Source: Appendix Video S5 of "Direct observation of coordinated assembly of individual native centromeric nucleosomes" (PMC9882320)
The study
The authors attach single centromere DNA molecules to a coverslip, add whole-cell extract of budding yeast (Saccharomyces cerevisiae) carrying fluorescent kinetochore proteins, and use TIRF microscopy to watch proteins come and go on each DNA. Cse4 is the yeast CENP-A, the centromeric histone H3 variant. No intact cells are filmed.

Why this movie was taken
To follow Cse4 on a shortened template. The DNA is an 80 bp CDEIII-containing fragment, dye-labelled and tethered at one end, designed to be too short to wrap once around a Cse4 core particle. Left panel: DNA (Atto-647, far-red channel), with the molecule of interest at the centre. Right panel: Cse4-GFP (488 nm). Per the methods, GFP was imaged every 5 s and DNA every 60 s; the printed clock runs 00:00 to 33:15 min:sec. Scale bar 3 µm.

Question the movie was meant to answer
Does Cse4-GFP signal appear at the position of the 80 bp DNA, and if so, when and for how long?

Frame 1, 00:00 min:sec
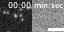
The system is the first step in building a yeast kinetochore, taken out of the cell: single 80 bp CDEIII DNAs are tethered to glass and bathed in extract that supplies the assembly proteins. In budding yeast, other work shows that the CBF3 complex recognises CDEIII by sequence, and that the chaperone Scm3 brings Cse4–H4 to the centromere. DNA then wraps around a histone core containing Cse4, and inner kinetochore proteins such as Mif2 help hold the particle in place. This fragment keeps the CBF3 docking site but is too short for one full wrap. It therefore asks whether Cse4 can be recruited without being locked in by wrapping. If recruitment and wrapping are separate steps, Cse4 might visit briefly and leave; a long stay would suggest that protein contacts alone can hold it.

At time zero the template is present and no Cse4 is detectable on it. The DNA dye marks a bright spot at the centre, with several dimmer neighbours that are probably other tethered DNAs. At the matching central position, Cse4-GFP shows only background grain, with no distinct focus. The DNA thus appears unoccupied by Cse4, although a single faint GFP could be lost in this noise, and unlabelled CBF3 could already be bound unseen.

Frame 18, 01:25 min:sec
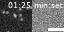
The 80 bp template stays tethered but has not visibly recruited Cse4 in the first minute and a half. No Cse4-GFP focus rises above the background grain at the central DNA's position, so there is no sign of a sustained stay. A dim visit, or one lasting only a few seconds, could still have been missed.

The missing signal is not explained by loss of the template, because the central DNA and its neighbours are all still present when the DNA image refreshes after one minute. They shift slightly together, which points to stage drift rather than DNA motion.

An empty start is compatible with recruitment that needs several steps: CBF3 must find CDEIII, and Scm3 must then deliver Cse4–H4. Either could be limiting here, but both are unlabelled. This short wait cannot yet separate slow recruitment from an inability to hold Cse4 without wrapping.

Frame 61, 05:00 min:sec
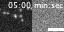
Cse4 still makes no detectable long stay on the 80 bp template through five minutes. No Cse4-GFP focus stands out from the grain at the central DNA's position for more than a moment; the brightest speck there, at 04:40, is clear in a single image only and is no stronger than specks away from any DNA. The DNAs all remain tethered through successive refreshes, so the template stays available.

The longer wait makes rapid, stable capture on this molecule less likely, but does not show that the fragment cannot recruit Cse4. CBF3 may not yet have bound, Scm3 may not have delivered Cse4–H4, or Cse4 may visit too briefly or dimly to see. In other work with this kind of extract, about 56% of native centromeric DNAs carry Cse4 after 90 minutes (PMC11876619). Even a wrappable DNA can therefore stay empty, and many molecules would be needed to blame the lack of wrapping.

The central DNA spot is elongated along the same axis at each refresh and is about one and a half times as bright as its nearest neighbour, so it may be two unresolved molecules rather than one. An 80 bp DNA, about 27 nm long, is far too short to look stretched.

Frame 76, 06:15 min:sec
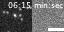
Cse4 still makes no detectable stay on the 80 bp template. From 05:00 to 06:15 no Cse4-GFP focus persists at the central DNA's position, and the specks near it change from one GFP image to the next, as noise does. The template itself remains: when the DNA image refreshes at 06:00, the central DNA and its neighbours are all there, shifted together by drift.

The state is therefore unchanged, with DNA available and Cse4 undetected. The longer wait fits a slow or failed step before stable Cse4 deposition, but it also fits visits too short or dim to see here, and one molecule cannot separate these.

The refreshed central spot is bright and still elongated along the axis it has kept since the start, whereas the nearest neighbour's shape changes direction between refreshes, as noise would. Two closely spaced DNAs therefore remain a plausible reading of the central spot.

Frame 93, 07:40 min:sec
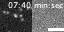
Cse4 still makes no detectable stay on the 80 bp template, now more than seven and a half minutes into the recording. From 06:15 to 07:40 no focus holds at the central DNA's position. One brighter speck at 07:40 lies close to the matching position of a neighbouring DNA, but it is absent at 07:25 and resembles other grain, so I would not call it a Cse4 visit.

The template remains available: the DNA image refreshes at 07:00 with the central molecule and its neighbours all in place, shifted slightly together by drift. The block therefore probably lies in CBF3 docking, Cse4–H4 delivery or retention, which this view cannot separate.

The central DNA spot stays elongated along the same axis while the nearest neighbour is compact, so two closely spaced molecules, offering two docking sites, remain possible.

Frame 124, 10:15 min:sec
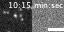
Cse4 still makes no detectable long stay on the 80 bp template past ten minutes. From 07:40 to 10:15 no Cse4-GFP focus holds at the central DNA's position. A faint bright patch lies near it at 09:50, but for a single image and no stronger than grain elsewhere, so it is not good evidence of a visit. The speck near a neighbouring DNA at 07:40 does not recur either, supporting noise.

The central DNA and its close neighbours remain tethered through the refreshes at 08:00, 09:00 and 10:00, so Cse4 continues to have a target. What is missing is a visible, retained Cse4 particle. CBF3 may be bound unseen, with Cse4–H4 either not delivered or leaving quickly because this DNA cannot complete a wrap, but that is a guess.

The central spot is a little more compact at 10:00 but keeps its long axis, and its total dye signal is as high as at any earlier refresh. No dye has therefore been lost, and the change is probably focus or noise; DNA folding could not cause it, since 80 bp is below the resolution.

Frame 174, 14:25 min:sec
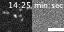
Cse4 still shows no retained binding to the 80 bp template, now beyond fourteen minutes. From 10:15 to 14:25 no focus persists at the central DNA's position. Isolated bright specks near it, the strongest at 13:25, last a single image and are matched by specks away from any DNA, so they do not count as visits. Visits lasting seconds could still be missed.

The central DNA and its close neighbours survive every refresh, so the extract has not stripped them from the glass. If the dye sits at the free end, its persistence also argues against nucleases cutting the template, leaving CBF3 docking, Cse4–H4 delivery or retention as the likelier limits. Weak retention without a full wrap remains a guess, because Cse4 has not been seen to arrive.

The central spot keeps the same long axis from 11:00 to 14:00, as two closely spaced DNAs would, and its total dye signal is only about a tenth below that at 10:00. Both possible docking sites therefore appear to have lasted.

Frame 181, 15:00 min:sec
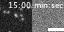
Cse4 is still not detectably retained on the 80 bp template at fifteen minutes. From 14:25 to 15:00 no Cse4-GFP focus holds at the central DNA's position, and the grain there changes between images. Any Cse4–H4 that Scm3 delivers must therefore be leaving too quickly or be too dim to see, or none is arriving; this interval cannot separate these.

The template remains: when the DNA image refreshes at 15:00, the central molecule and its neighbours are all present, shifted together by drift. The central DNA is somewhat dimmer, but one lower reading does not establish dye bleaching or DNA loss.

The same refresh shows neighbouring DNAs as rounder spots and separates a nearby pair more clearly, while the central spot stays elongated. Blur across the field is thus a poor explanation for its shape, and two closely spaced DNAs become more plausible. If so, two potential CBF3 docking sites are being watched, both without visible Cse4.

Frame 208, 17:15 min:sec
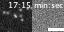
Cse4 is still not detectably retained on the 80 bp template past seventeen minutes. From 15:00 to 17:15 no Cse4-GFP focus holds at the central DNA's position in the images examined, even allowing for drift. GFP bleaching is a poor explanation for so long a blank, because new arrivals should bring unbleached Cse4 from the extract. Either delivery is rare on this molecule, or Cse4 leaves within seconds because nothing locks it in. The second reading fits a DNA too short to wrap, but remains a guess without a visible arrival.

The template persists through the refreshes at 16:00 and 17:00. Spots emerging beside the clock are tethered DNAs carried into view by the shared drift, not new binding. The central DNA is at least as bright as at 15:00, so its dimming then was not lasting dye loss. It stays elongated along much the same axis while neighbours are rounder, which modestly supports two closely spaced DNAs.

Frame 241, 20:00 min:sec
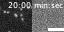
Cse4 is still not detectably retained on the 80 bp template at twenty minutes. From 17:15 to 20:00 no Cse4-GFP focus holds at the central DNA's position. A faint bright patch at 20:00 lies off the matching positions of the central DNA and its close neighbours and is no stronger than other grain, so it is not evidence of recruitment.

The template stays tethered through the refreshes at 18:00, 19:00 and 20:00, so Cse4 still has a target. Its dye signal broadens and softens at 19:00 but keeps the same long axis, which remains compatible with two closely spaced DNAs.

GFP is recorded every 5 s, and no focus at the central DNA clears the grain in even two successive images here. A Cse4 bright enough to see has therefore not stayed more than about ten seconds. Poor retention on a DNA that cannot wrap the core would fit, but failed delivery remains equally possible.

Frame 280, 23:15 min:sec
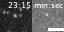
Cse4 has now arrived at the 80 bp template after almost 22 minutes of apparent vacancy. A compact Cse4-GFP focus appears at 21:45 over the central DNA, is well above the grain by 21:50, and holds the same place to 23:15. Its brightness flickers, nearly sinking into the grain at 22:25 and 23:05, but it does not clearly leave. This is one stay of about 90 seconds so far, too long and too fixed for a passing molecule.

Scm3-assisted delivery to CBF3-bound CDEIII would explain stable-looking capture without a full DNA wrap, though both proteins are unlabelled. A chance landing on the glass is less likely at this position but is not excluded. Total delivery failure now looks unlikely; rare arrival fits better. The focus sits about a quarter of a micrometre from the middle of the DNA spot, roughly along its long axis, which could reflect channel alignment or binding to one of two neighbouring DNAs.

One neighbouring DNA, present at the 21:00 refresh, is gone at 22:00, probably through dye bleaching or loss from the glass, while the central DNA remains.

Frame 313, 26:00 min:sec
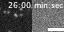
Cse4 stays on the 80 bp template for about two and a half minutes and is then lost. Its GFP focus continues past 23:15, is weak but present at 24:10, and is gone by 24:15. Having been there since 21:45, it made one nearly continuous stay of about 145 to 155 seconds. No focus holds there again through 26:00.

The central DNA remains through the refreshes at 24:00, 25:00 and 26:00, so template loss does not explain the disappearance. Cse4 probably dissociated because CBF3 and Scm3 contacts can recruit it, but this DNA cannot wrap the core and lock it in. GFP bleaching on a still-bound Cse4 would look the same. It is less likely, because in the same study's recording of native CEN3 DNA, also at 5 s per image, Cse4-GFP stays visible for over 20 minutes.

The second half of the stay is only slightly dimmer than the first, within the flicker, and shows no lasting fall to half brightness, so stepwise loss of one of two Cse4 copies is not evident. The stay is not unusually short either: median Cse4 stays on native centromeric DNA are 113 to 147 seconds (PMC11876619). What this molecule lacks is the much longer kind of stay.

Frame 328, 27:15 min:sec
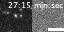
Cse4 has not detectably returned to the 80 bp template, about three minutes after its one clear visit ended. From 26:00 to 27:15 no Cse4-GFP focus persists at the central DNA's position. A bright speck at 27:15 lies away from every tethered DNA and was absent at 27:00, so it is probably noise or a molecule passing near the glass.

If CBF3 stayed on CDEIII after Cse4 left, it has not been quickly refilled, so Scm3-assisted delivery may be slow. CBF3 may equally have left with Cse4, since both are unlabelled, and a bleached Cse4 still on the DNA would also keep the site dark.

The template is still there. At the 27:00 refresh the central DNA and one neighbour look brighter and more compact, probably through focus or dye fluctuation rather than DNA exchange. The central spot keeps its elongation along the same axis it has had throughout, so two closely spaced DNAs remain plausible.

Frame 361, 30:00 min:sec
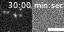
Cse4 has not detectably returned to the 80 bp template, nearly six minutes after its clear visit ended. From 27:15 to 30:00 no Cse4-GFP focus clears the grain at the central DNA's position in two successive images, so any visible return would have lasted no more than about ten seconds. Since the first clear arrival took almost 22 minutes, another wait of this length is unsurprising if delivery by Scm3 is rare.

Dissociation from a DNA too short to wrap remains the likelier reading of the earlier loss, but this interval does not test it: a bleached Cse4 still on the DNA would keep the site dark and might block a newcomer.

The template persists through the refreshes at 28:00, 29:00 and 30:00. Its signal lengthens along the same axis at 28:00 and 29:00, then tightens, while a neighbour tilts differently; this keeps two closely spaced DNAs possible. A more distant neighbour that had dimmed is brighter by 30:00, so its dye was not lost.

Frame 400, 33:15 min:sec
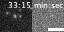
Cse4 reaches two 80 bp templates in the last minute and a half. On the nearest neighbouring DNA a Cse4-GFP focus appears at 31:55 and is present in all but one image to 33:15, a stay of at least 80 seconds, still in progress when filming stops. The central DNA regains Cse4 at 32:20, at the same place on the DNA as its earlier visit and about as bright as that visit's second half, and holds it until 33:05, about 50 seconds; by 33:10 it is gone. Both DNAs carry Cse4 at once for most of that time.

The central focus vanishes while its neighbour's stays lit, so a general loss of focus or laser light cannot explain it; Cse4 probably left, with bleaching the remaining alternative. The return after some eight minutes also shows that the site was not permanently blocked, unless this is a second DNA. Scm3–CBF3 delivery without a full wrap would explain foci that recur on DNAs, and chance sticking to glass becomes less likely.

Relative to the neighbour's focus, the central one lies about 0.1 µm further toward one end of its elongated DNA spot, which modestly supports Cse4 binding one of two closely spaced DNAs. The central DNA is still tethered at 33:00, while two other DNAs fade or vanish at that refresh, probably from bleaching, focus or detachment.

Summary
In this extract, tethered 80 bp CDEIII DNA offers a docking site for the kinetochore assembly proteins. Other work shows that CBF3 recognises CDEIII and that Scm3 delivers Cse4–H4, around which centromeric DNA then wraps. This fragment should attract that machinery but cannot complete the wrap, so it separates recruitment from locking in.

No lasting Cse4-GFP focus appeared on the central DNA for almost 22 minutes, although the DNA stayed available. Cse4 then arrived at 21:45, stayed with flickering brightness until 24:10 and was gone by 24:15. After about eight empty minutes it returned at 32:20 for about 50 seconds. A neighbouring DNA gained Cse4 at 31:55 and still held it at the end. The central DNA remained each time, so Cse4 probably dissociated; bleaching is possible but less likely. Rare delivery and limited retention without wrapping fit this sequence best, but CBF3 and Scm3 were never visible.

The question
Yes, Cse4-GFP appears at the 80 bp DNA, late and twice: from 21:45 to 24:10 (about 145 to 155 seconds) and from 32:20 to 33:05 (about 50 seconds). The neighbour's stay lasts at least 80 seconds and is cut off by the end. Otherwise no focus at the central DNA clears the grain for more than about ten seconds; shorter or dimmer visits could be missed.

The study's other recordings give a comparison. On native CEN3 DNA, Cse4 also makes visits of one to two minutes, but then one stay lasts over 20 minutes to the end of filming. On a 250 bp DNA tethered at both ends, which should hinder wrapping, only visits of about 30 to 80 seconds occur. The short DNA thus behaves like the wrap-hindered one. The movie still does not prove that wrapping limits the stay: these are single examples, and median stays on native centromeric DNA are themselves only 113 to 147 seconds (PMC11876619), so what is missing is the rare long stay. The supplement's title also calls this template a "CDEIII mutant", so an altered docking site cannot be ruled out from the film.

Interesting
First, the central DNA spot is elongated along one axis at nearly every refresh and brighter than its neighbours, and both Cse4 visits fall toward one end of it. Two DNAs may be tethered close together, with one capturing Cse4 twice. Confidence is low to moderate, as channel alignment is imperfect. Counting bleaching steps of the DNA dye and aligning the channels with beads would test it.

Second, the foci disappear without a lasting half-bright stage, although the first visit dims slightly and flickers. Cse4 may leave as one unit, or as a single copy, before a stable octamer forms. Confidence is low because the flicker is large. Step analysis on many molecules at lower laser power would test it and separate bleaching from dissociation.

Third, two neighbouring DNAs gain Cse4 within half a minute of each other after a long vacancy. CBF3 may have docked late and primed both sites for Cse4 delivery, or the timing is chance. Confidence is low. Co-imaging a labelled CBF3 subunit and Scm3 with Cse4, on this DNA and on mutant CDEIII, would show whether their arrival precedes these visits.

